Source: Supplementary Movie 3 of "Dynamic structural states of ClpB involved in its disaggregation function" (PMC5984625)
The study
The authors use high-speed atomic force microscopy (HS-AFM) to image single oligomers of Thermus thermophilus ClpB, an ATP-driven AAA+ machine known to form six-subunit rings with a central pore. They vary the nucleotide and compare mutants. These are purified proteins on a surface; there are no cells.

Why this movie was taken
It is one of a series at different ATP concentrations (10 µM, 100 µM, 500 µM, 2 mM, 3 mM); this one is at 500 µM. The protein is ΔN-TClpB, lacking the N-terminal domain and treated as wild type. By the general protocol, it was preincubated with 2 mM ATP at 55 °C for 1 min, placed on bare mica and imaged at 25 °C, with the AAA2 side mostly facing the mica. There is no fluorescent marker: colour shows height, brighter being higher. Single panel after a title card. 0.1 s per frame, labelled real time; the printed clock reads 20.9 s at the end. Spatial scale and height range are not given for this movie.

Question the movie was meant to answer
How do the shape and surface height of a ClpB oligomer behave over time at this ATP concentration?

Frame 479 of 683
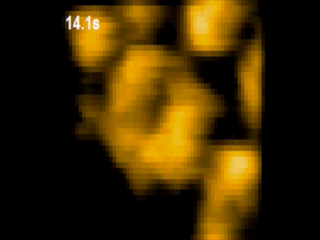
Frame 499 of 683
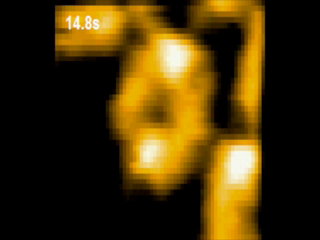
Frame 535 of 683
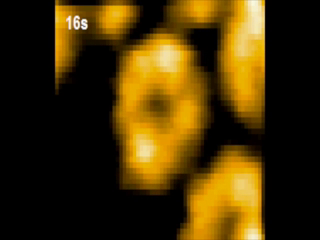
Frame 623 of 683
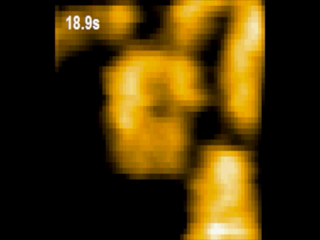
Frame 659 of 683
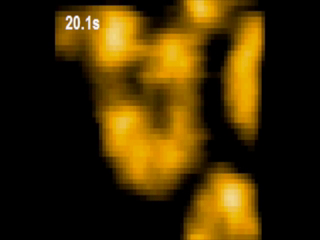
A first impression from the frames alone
The ring becomes longer along its peak axis when the new two-peaked form starts, and shortens when that form ends. Seen: up to about 14.1 s the ring is an egg-shaped outline only modestly longer than wide. From 14.8 to 18.3 s the top end lies clearly further from the pore, the lower end hardly moves, and the width does not grow, so the outline is a long oval. At 18.9-19 s, when both peaks vanish, it is shorter and squarer. The notes treat the event as a shift in height axis only. Inference: footprint and height pattern may be coupled, with two half-rings separating along the axis of the raised sectors. A speculative alternative is that the ring took up a subunit or fragment at its top, because the new lobe appears just as the upper-right neighbour shrinks from view. Neighbours also shift at this time, so drift during the scan could stretch the image, although drift alone should move the lower end and pore by a similar amount.

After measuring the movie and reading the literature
A ClpB ring lengthens and narrows for seconds
In one of three episodes in which a single ring of the protein-untangling machine ClpB showed two high points, the ring was also clearly longer along the line joining them and narrower across it, for about four seconds, but why is untested.

ClpB is a six-part ring. Here one ring on mica repeatedly shows two raised sectors, the form the authors call a twisted half-spiral. The first reader saw the ring lengthen when the raised pair appeared in a new place.

That shape change is real, in one event of one molecule. At three fixed height thresholds the top edge moves out by 6.2-6.5 scan lines while the bottom edge moves at most 0.6, and the length falls back after 18.85 s. The ring also narrows by 6-13%. Outline, steepest slope and crest line agree. Sustained lengthening follows a visible opening at 14.3 s and ends within one scan.

The evidence against the wider reading comes first. Of three two-peaked dwells only the last is strongly oval along its peaks (1.02, 1.14, 1.42), although the first has the strongest height pattern. After 19.7 s the ratio is again often about 1.3 without a strong two-peak pattern. In Movies 1, 2 and 4 the outline axis follows the raised axis (0.65, 0.33, 0.46), but the crest line does so clearly only in Movie 4, so tip broadening may account for the rest. Coupling is therefore not a rule.

Scale matters too. Source pixels are drawn 1.64 times taller than wide here, against 1.33-1.48 elsewhere. I infer a true ratio near 1.34 from ring shapes in other movies. If pixels were square, an existing long axis would have turned instead, with no net lengthening. Lengthening along the vertical and narrowing across it hold either way.

Drift is unlikely: neighbours hardly drift during the event. A height offset alone would widen the ring. Relative to 12-14 s, areas rise 0-6% and contours 2-3%, short of a sixth; but area is 14% above the 4-8.7 s value while the height offset also rose, so subunit exchange is not excluded. Separation of two half-rings fits but was not seen directly, and its cause is untested.

The paper names the form, reports moving peaks and breaking seams, and prints an oval example (Supplementary Fig. 11c), but measures outline and height separately. Static two-seamed rings are known in RavA. What remains is a modest measured case of a known distorted form. Raw data with true pixel sizes, and more molecules, would decide it.

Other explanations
Tip broadening of taller ends as main cause (15%; probably contributes more often): end brightness rises 149 -> 196 against 143 -> 154 at the sides. It cannot narrow the waist and should move the crest little, but crest length did rise 2.5 units. No tip simulation was run.
Subunit or fragment exchange (12%): the upper-right neighbour dims at 14.8 s as the top lobe appears, and the left side of the ring touches a neighbour at 13.9-14.0 s; the paper reports shuffling. Against: area and contour rise 0-6% relative to 12-14 s rather than about 17%. But +14% area relative to 4-8.7 s, with a rising height offset, means it is not excluded.
Squeezing by neighbours (8%): the right neighbour extends from about 15.8 s, after onset; the lower-right neighbour moves closer near 14 s. Not excluded.
Drift, image stretch or height offset alone (5%): during the event neighbours trend -0.04 rows per scan (scatter 1.2 rows, range -1.8 to +3.2), and the lower-right neighbour moves toward the ring. A general height rise at about 14.3 s is real but should widen the ring too.

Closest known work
PMC5984625 (source, opened): nearest. Same form, same relocation of peaks, same openings, and an oval example in Supp. Fig. 11c. Left as new: a measured time course of lengthening and narrowing in one ring, and the variation between dwells (1.02, 1.14, 1.42).
PMC8376356 (opened by keyword): 3D models from these HS-AFM images, half-spiral resembling a dimer of trimers with a second seam; no outline-axis dynamics in the passages seen.
PMC6987120 (opened by keyword): RavA planar C2 ring with two opposite seams, likened to ClpX; a static cryo-EM state of another protein.
PMC9646744, PMC6546751, PMC6593972: search abstracts only, not opened.

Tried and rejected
Displayed proportions: rejected. Square source pixels: not favoured, because rings in Movies 4 and 7 look round at about 1.34, but not excluded; it removes the lengthening of the longest axis. General coupling of footprint to height pattern: rejected as a rule (1 of 3 dwells strongly oval; crest test 1 of 3 other movies). Subunit step: not supported, not excluded. Volume: not measurable. Protomer counting: resolution too low. A check returned nothing and was replaced by a check. No spare calls for Movies 5, 6, 8 and 9.

